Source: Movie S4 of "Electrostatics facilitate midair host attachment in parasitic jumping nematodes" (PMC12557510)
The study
The authors film infective juveniles of the insect-parasitic nematode Steinernema carpocapsae, which can jump, and combine high-speed video with physical modelling to ask how electric charge on an insect host and moving air affect the worms' path through the air.

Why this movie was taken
It belongs to the wind experiments, with no charged host. Worms (about 25 µm wide and 400 µm long) were on folded wet filter paper inside a glass chamber, downstream of a small wind tunnel giving a horizontal airflow, set to about 0.2 m/s in these experiments. Single greyscale side view, no fluorescent marker or stain. The dark block at lower left is presumably the paper; the thin projections along its upper edge are not labelled and could be worms or paper fibres. Playback is 83.3 times slower than real time; the frame rate for this clip is not stated. No clock, scale bar or wind-direction arrow is printed.

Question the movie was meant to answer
How does a nematode move and orient its body after it jumps in a horizontal airflow?

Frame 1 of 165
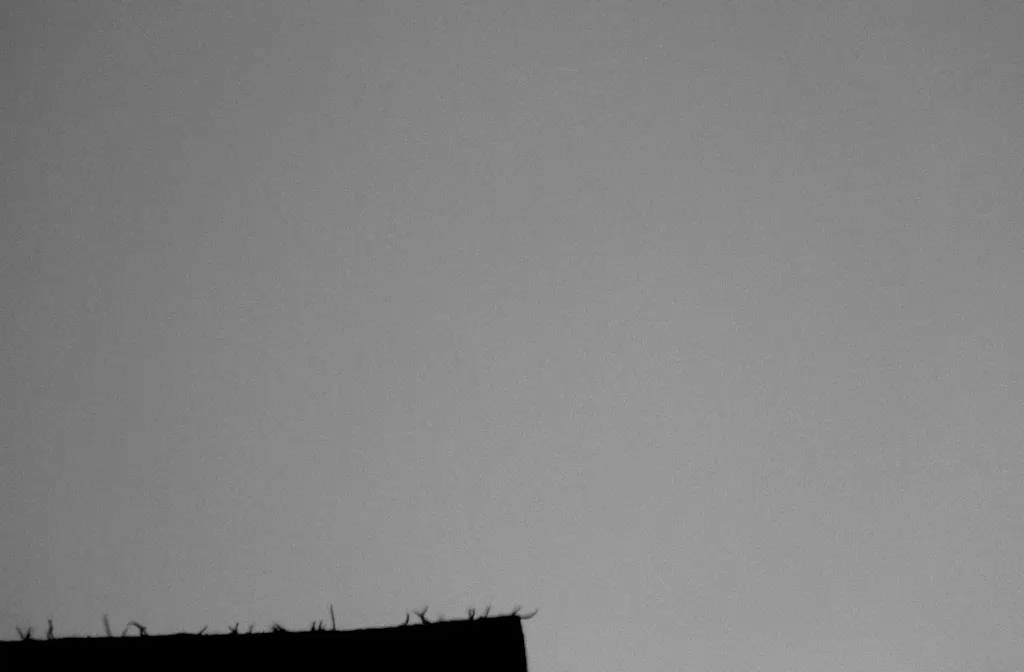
The system is the infective juvenile of *Steinernema carpocapsae*, a non-feeding, dauer-like third-stage larva that carries symbiotic *Xenorhabdus* bacteria and must reach an insect before its reserves run out. Other work shows that this species ambushes: the juvenile stands on its tail, then curls until its front end meets its body, where a water film holds the loop closed. Body-wall muscle tightens the bend against a pressurised body and elastic cuticle, and when the film gives way the stored energy straightens the worm and throws it off the surface. The wet paper therefore supplies both a perch and the water needed for the latch.

Once airborne, a worm this small and light should lose its launch speed quickly to drag, so even a gentle breeze could carry it. With no charged host here, the experiment isolates how airflow, launch momentum and gravity set its path and body orientation.

At this moment no juvenile is visible in flight; the air above the paper is empty. Thin projections, some upright and some curved, line the upper edge and overhang its corner. Some may be standing juveniles, but a still silhouette cannot separate them from paper fibres, nor show which, if any, is about to jump.

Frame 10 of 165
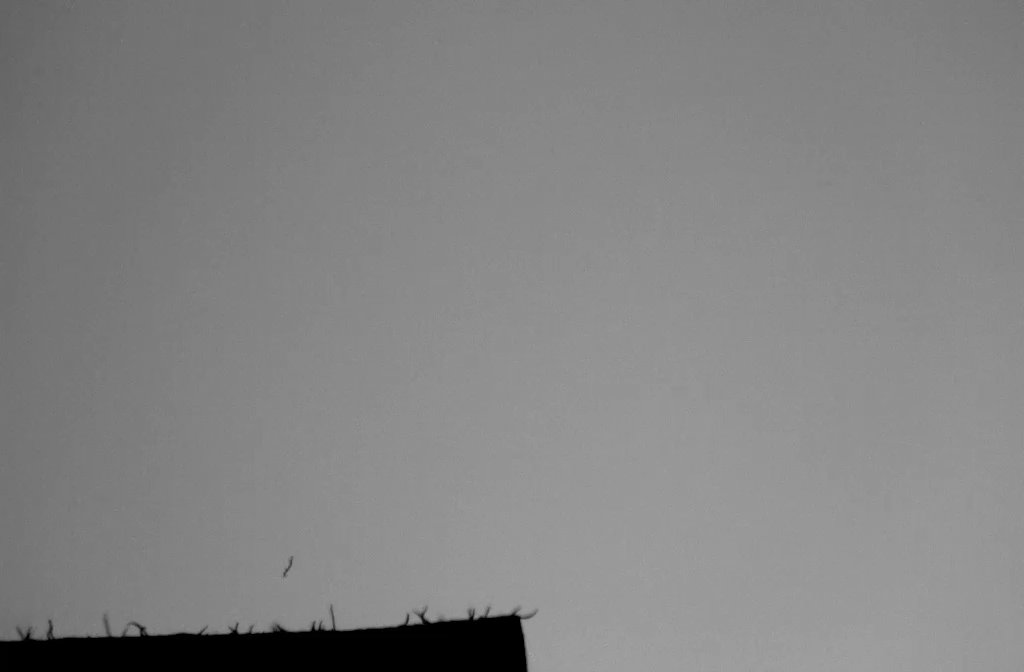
A juvenile has just released its jump. No body stands at this spot in frame 7; one frame later a thin, slightly wavy body rises about one body length straight up from a low tuft on the paper, apparently still touching it. By frame 9 it is free in the air. So it unfolded from a compact posture within one frame, under about half a millisecond at 24–30 frames per second, as expected for elastic recoil rather than ordinary muscle bending. A dark patch at the base of the tuft is gone afterwards, so the worm was probably folded there; the fold itself is too hidden to see.

The climb is almost vertical, about one body length (0.4 mm) per frame, or roughly 0.8–1 m/s. That is near published jump speeds for this species, 1.1–1.9 m/s [PMC8329732]. Sideways shift is only about an eighth of the rise, so launch momentum dominates, perhaps helped by slower air close to the paper.

The body goes from upright to nearly flat to steep in three frames, so it tumbles fast. Recoil probably pushes off away from the centre of mass, turning some energy into spin. The shallow S shape could be leftover elastic bending or a curve seen in projection.

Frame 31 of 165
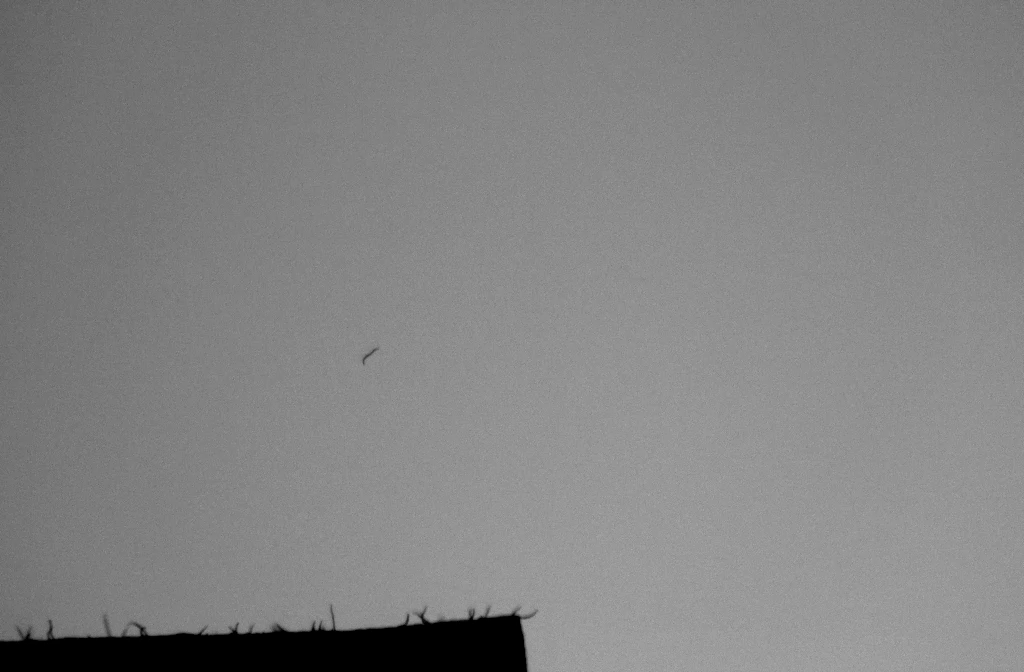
The juvenile is passing from a flight driven by its jump to one driven by the air. It climbs about nine more body lengths, but the rise per frame falls to less than a fifth of its starting value. Most of that loss comes early, when the worm is fastest; gravity alone would slow it evenly, so drag on this thin, light body is probably the main brake.

Meanwhile its sideways speed, toward the paper's free corner, grows by about two thirds. In the study's still-air jump filmed at the same slow-down, sideways speed instead dies away, so this gain points to the wind dragging the worm along, perhaps helped by faster air farther from the paper.

The tumble also fades. The body keeps turning in one sense, ever more slowly, until about frame 26, pauses near diagonal, and by frame 31 has begun to turn back a few degrees, while its curvature stays similar. Air resistance has probably damped the launch spin, and the turn back suggests that air torque now acts instead, although rotation out of the viewing plane would be hard to see. Nothing here requires active steering by the muscles.

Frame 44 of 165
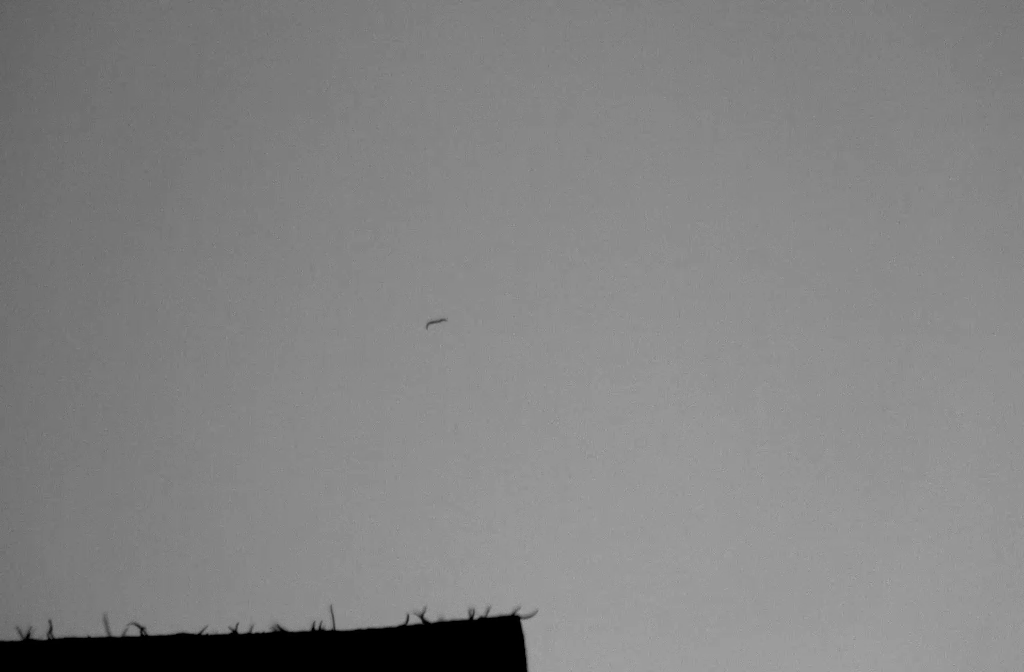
The juvenile is now mostly being carried by the air as its jump runs out. It travels almost three body lengths toward the paper's free corner and gains only about one and a half in height. Its sideways speed rises only slightly while its climb slows by more than half. A nearly steady sideways speed suggests that the worm has almost caught up with the local wind, leaving little horizontal drag. If the clip plays at 24–30 frames per second, that speed is roughly 0.17–0.22 m/s, close to the set airflow. Gravity and the weakening drag are probably removing the last upward motion.

The body rotates smoothly from diagonal to nearly level, and it does so in the opposite sense to the launch tumble. Leftover spin in this plane therefore cannot explain the turn. Air torque on the bent body is likelier: as the sideways slip vanishes, the worm moves mainly upward through the air, and elongated bodies at this scale can turn broadside to such motion. Faster air higher up would push the same way. The upwind end keeps its downward hook, so the body turns without visible reshaping, but these few milliseconds are too short to exclude slow muscle activity.

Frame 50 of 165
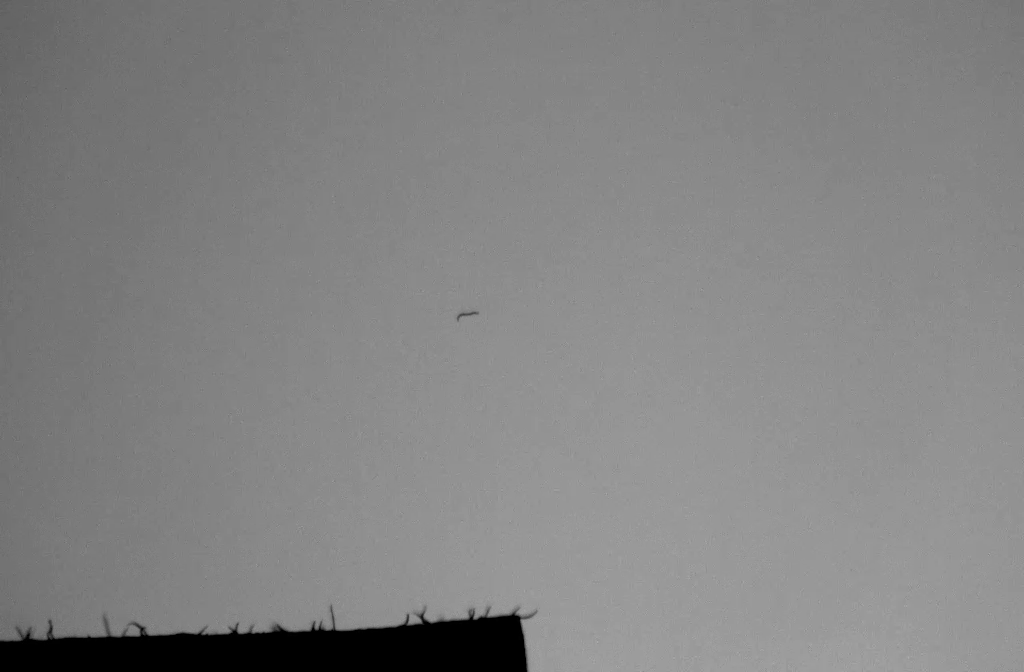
The juvenile is nearing the top of its flight: the wind keeps carrying it sideways while the last upward speed from the jump runs out. It drifts about one and a third body lengths toward the paper's free corner, at the same pace as before, but rises only about a third of a body length. The unchanged sideways speed again fits a worm moving nearly with the air.

In still air, gravity and the remaining drag should now brake the climb together. At an assumed 24–30 frames per second the climb slows no faster than gravity alone would cause, so slightly rising air may already be offsetting part of the worm's weight, although the interval is only 2–3 ms long.

The body tips only a few degrees further toward level, so the turn has become slow. The hook at the upwind end persists, perhaps held by muscle tone or by the body's resting shape.

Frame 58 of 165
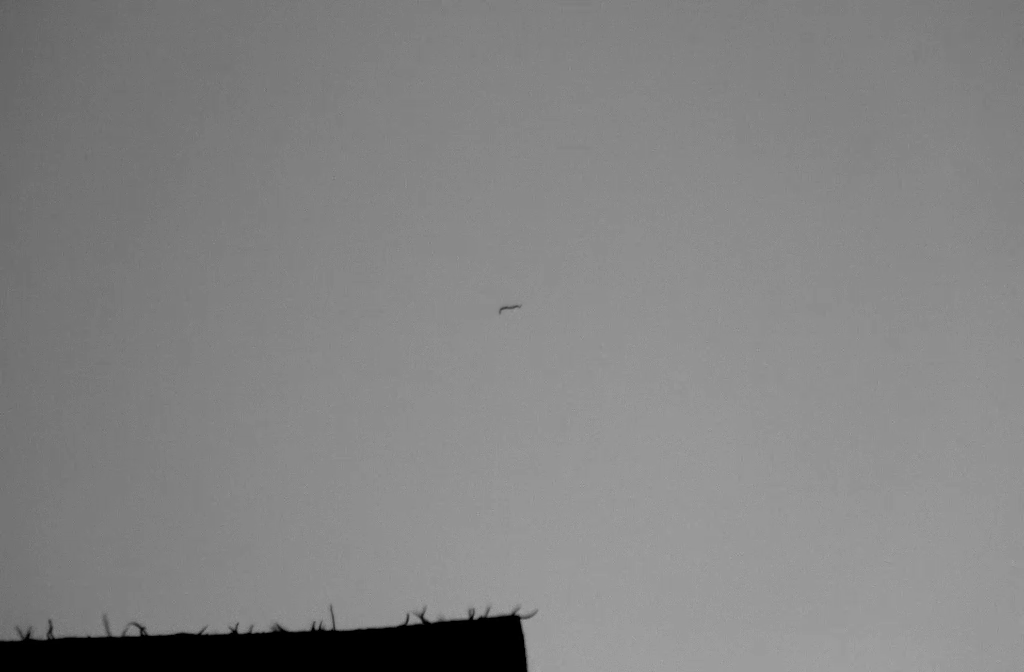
The juvenile is coasting with the airflow and still gaining a little height, in a nearly fixed posture. It drifts about one and three-quarter body lengths past the last position, at the same pace as before, while rising about a quarter of a body length, so the top of flight has not been reached. The climb per frame falls by only about a quarter within these eight frames. At an assumed 24–30 frames per second, gravity over roughly 3–4 ms should have taken away nearly all of so slow a climb, even before drag. A weak upward component in the air is therefore probably helping.

The body stays almost level with its upwind hook down and its curvature unchanged. The slow turn toward level comes to a stop near the middle of the interval, so whatever torque was acting on the body is now very small.

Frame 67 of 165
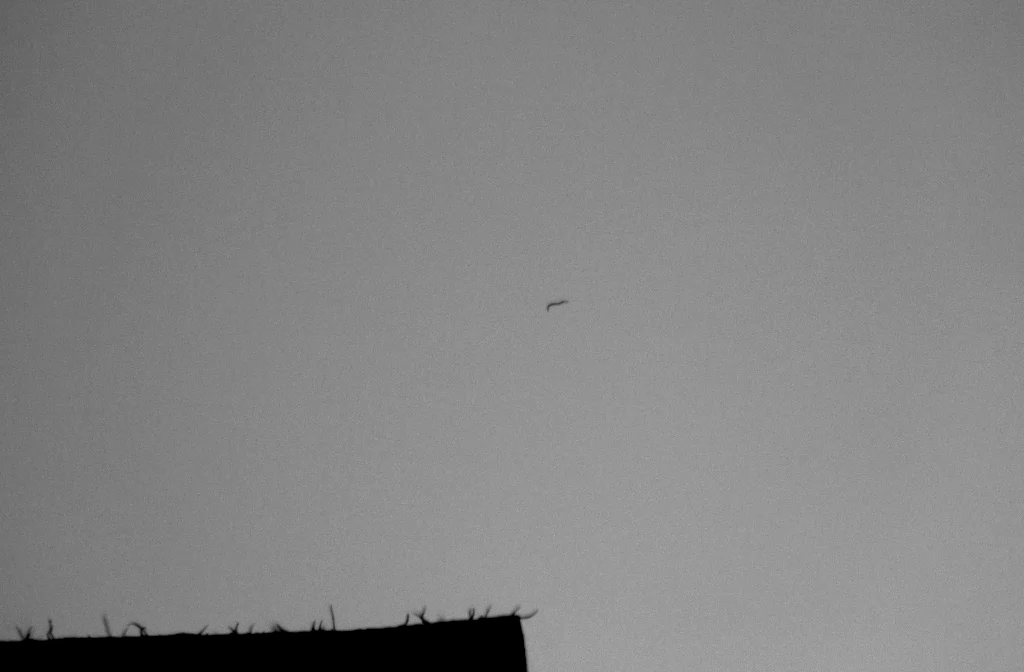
The juvenile is now carried almost entirely by the airflow, and its climb has nearly ended. It drifts about two body lengths downwind at its earlier pace, passing beyond the paper's free corner, but rises only a fifth of a body length or less. The climb per frame is about half that of the previous interval, so the slowing is now clearer.

At an assumed 24–30 frames per second, gravity alone should have stopped so slow a climb within these 3–4 ms, and any downward drag vanishes as the worm stops rising through still air. A weak updraft is therefore more likely than before, though a slight camera tilt could also make level drift look like climbing.

The hook persists, but the body has reversed its turn: after levelling, its downwind end now tips about five degrees upward. The reversal means this is not the earlier rotation carrying on. A weak torque from the changing airflow on the asymmetric body, or rotation out of view, could explain it. No muscular steering is evident, although this interval is too short to exclude it.

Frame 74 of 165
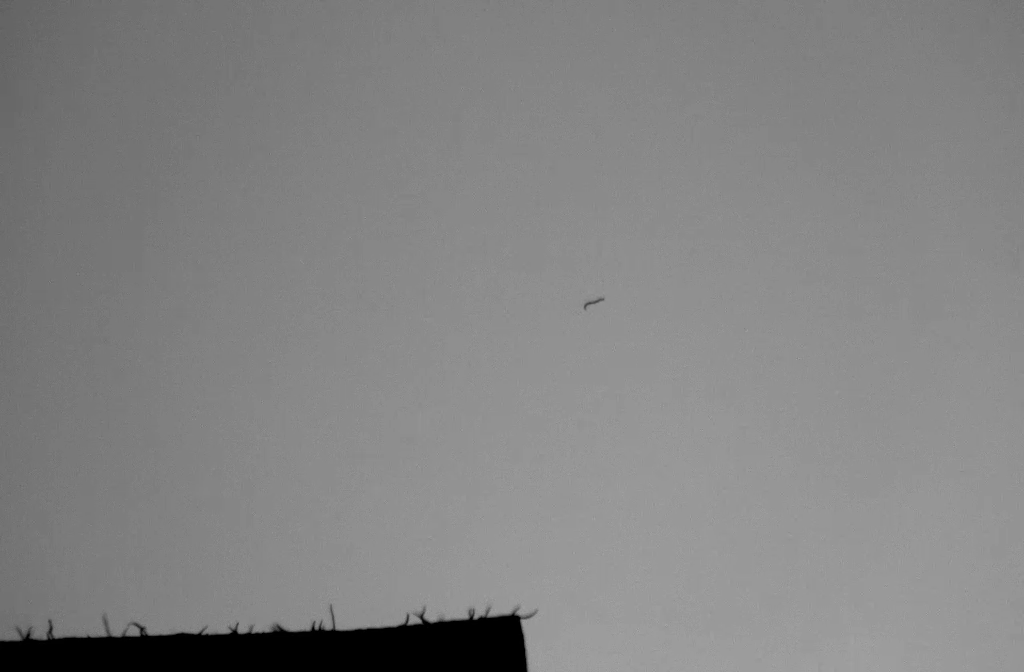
The juvenile is very near the top of its flight: the launch has little or no upward motion left to give, and the airflow supplies almost all its travel. It drifts about one and a half body lengths downwind at its earlier pace and gains less than a tenth of a body length. In still air, gravity acting over these roughly 3 ms should have turned so slow a climb into a clear descent, yet the worm only eases toward level. This gentle turnover adds to the case for weakly rising air. In the study's still-air jump at the same slow-down, the path curves over at its top roughly ten times more sharply.

The body, however, keeps turning. Its downwind end tips about five degrees further upward while the upwind hook stays down, continuing the trend of the last interval. The bend itself barely changes, so the whole worm is rotating slowly rather than reshaping. Air torque on its asymmetric body probably causes this, since the launch spin had already stopped and reversed; active bending is not evident.

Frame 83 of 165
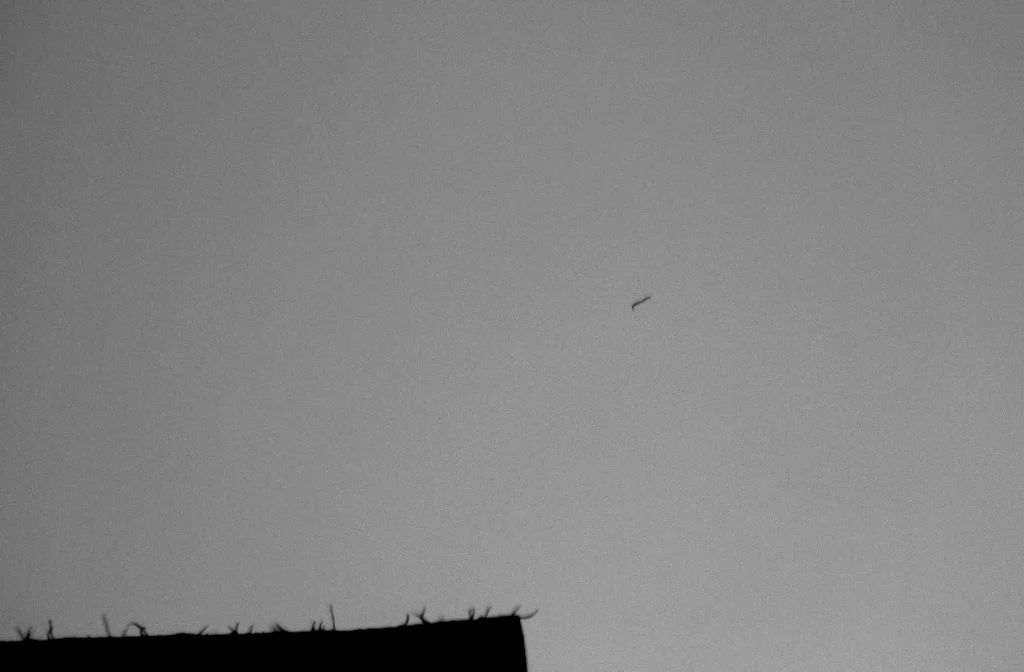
The wind keeps carrying the juvenile along a nearly level path, with its slow turn continuing. It drifts almost two body lengths further from the paper at about the same pace and passes its highest point near frame 79, with almost no change in height. At an assumed 24–30 frames per second, gravity acting alone should lower a worm starting from rest by about a fifth of a body length over these 4 ms, so the missing downturn further favours a weak updraft.

The downwind end rises roughly another eight to ten degrees, steadily. Faster air higher above the paper would tend to push that end down, and simple broadside settling would favour a level body. Leftover launch spin is unlikely too, because the body had already stopped and reversed its turn twice. Torque from the air on the asymmetric body, or slow rotation out of view, seems likelier. The upwind hook is now visibly shallower, by about a third, possibly from roll out of view; elastic or muscular unbending cannot be excluded.

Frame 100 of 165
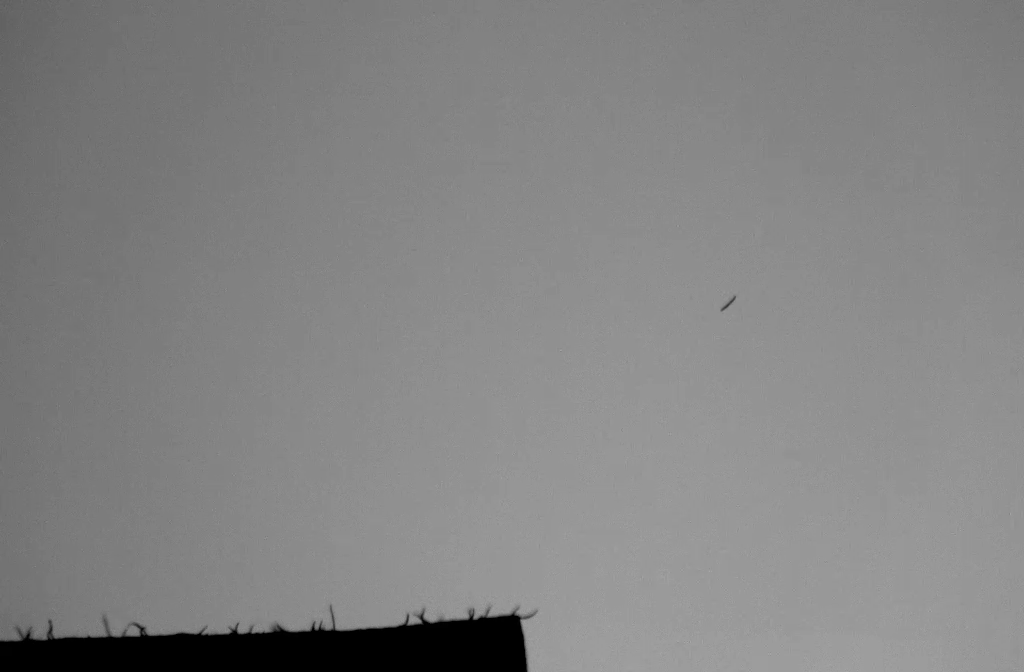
The juvenile is carried downwind without measurable descent while its body keeps rotating. It drifts about three and a half body lengths at its earlier pace, and its height changes by no more than about a tenth of a body length. At an assumed 24–30 frames per second, this lasts roughly 7–8 ms, enough for a worm starting from rest in still air to fall about half a body length even with drag. The case for a weak updraft is therefore stronger, unless the assumed playback rate is too low. A slight camera tilt, which I suggested earlier, could hide a steady slope but not the missing downward curve.

The downwind end rises another 15 degrees or so, to near diagonal, while the upwind hook fades by about frame 91, leaving an almost straight outline. Real unbending should make the body span longer, yet its end-to-end span is no greater. Rotation out of view, showing the bend edge-on, is probably the better explanation; elastic or muscular straightening remains possible.

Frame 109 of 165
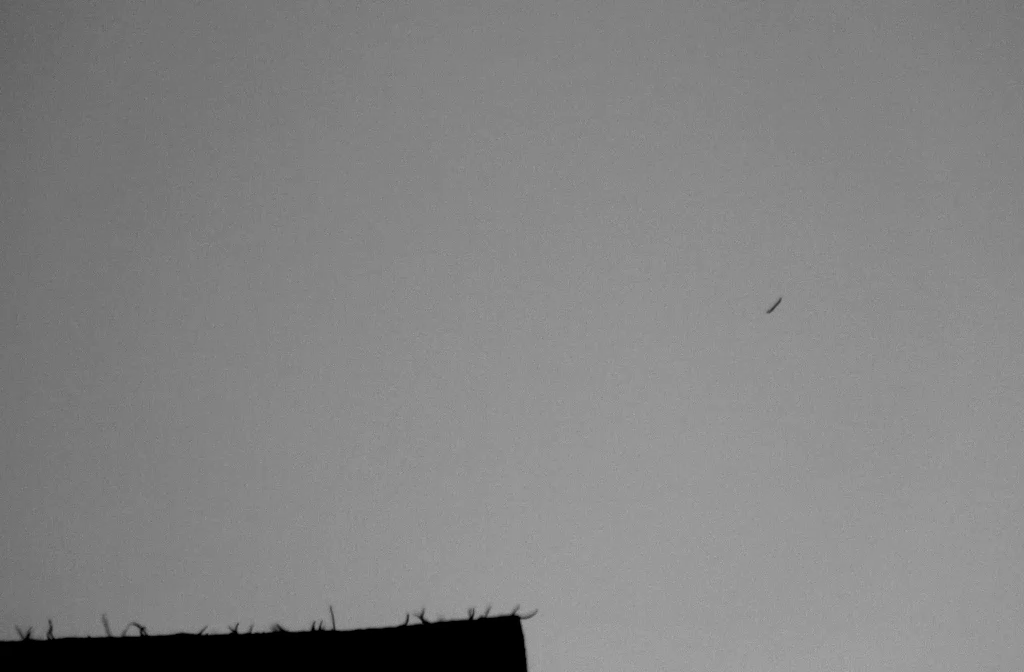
The airflow still carries the juvenile and largely offsets its weight, though it has now begun to sink. The worm drifts almost two body lengths further downwind at close to its earlier pace and ends about a tenth of a body length lower, a small but steady loss. At an assumed 24–30 frames per second, a worm falling since its peak near frame 79 should by now drop several times as far in these roughly 4 ms, even with drag. A weak updraft therefore remains the best explanation.

The tilt steepens by only a few degrees, so the visible turn has slowed. The outline regains a shallow bend, now bowed downward, opposite to the earlier upwind hook. A bent body rolling about its long axis would look straight edge-on and then reversed, so this supports the rotation I proposed. Muscle reversing the bend in roughly 10 ms would be unusually fast for nematode undulation, but a faint bend in projection cannot exclude real reshaping.

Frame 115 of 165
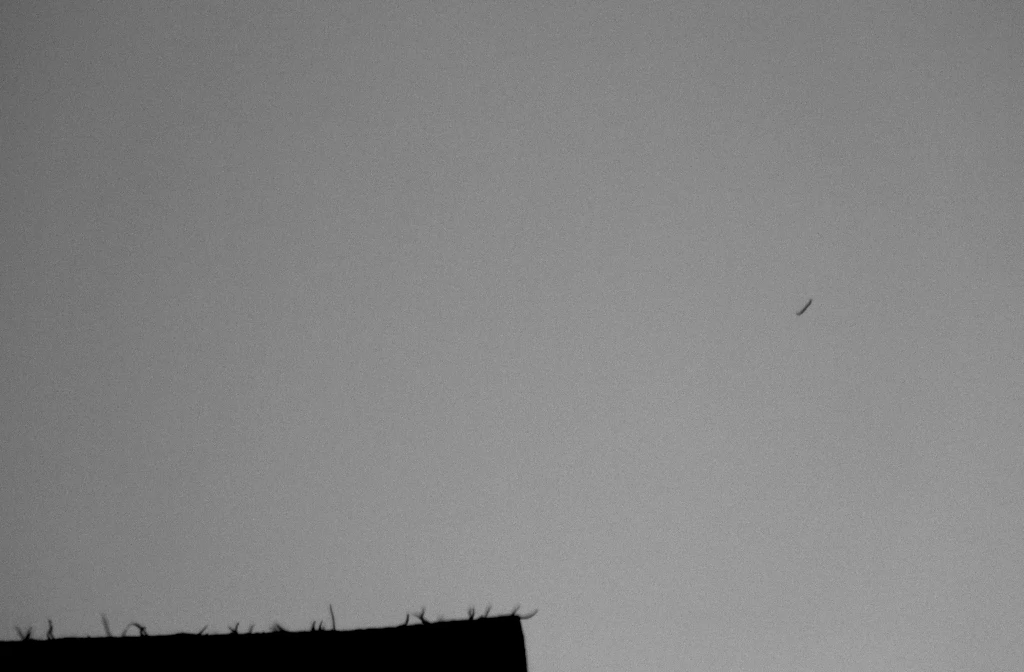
The airflow keeps carrying the juvenile downwind, and its sinking is now a little clearer. It drifts about one and a quarter body lengths at close to its earlier pace and drops a little under a tenth of a body length, slightly faster than in the last interval. At the assumed playback rate, this is a descent of roughly 0.01 m/s. A rough drag estimate for a worm this size gives a still-air settling speed of about 0.05–0.08 m/s, and a juvenile in the study's still-air clip at the same slow-down settles at about 0.06–0.07 m/s on the same assumptions. Weak upward air that does not quite support its weight would explain the difference, as would an updraft that is fading.

The tilt stays near diagonal, so rotation in the viewing plane has almost stopped over these 2–3 ms. The downward bow persists and is slightly more distinct, with the upwind end lying flatter than the rest. Its persistence makes the reversed curve unlikely to be noise and fits the roll proposed earlier, but it cannot separate continuing slow roll from a small elastic or muscular change.

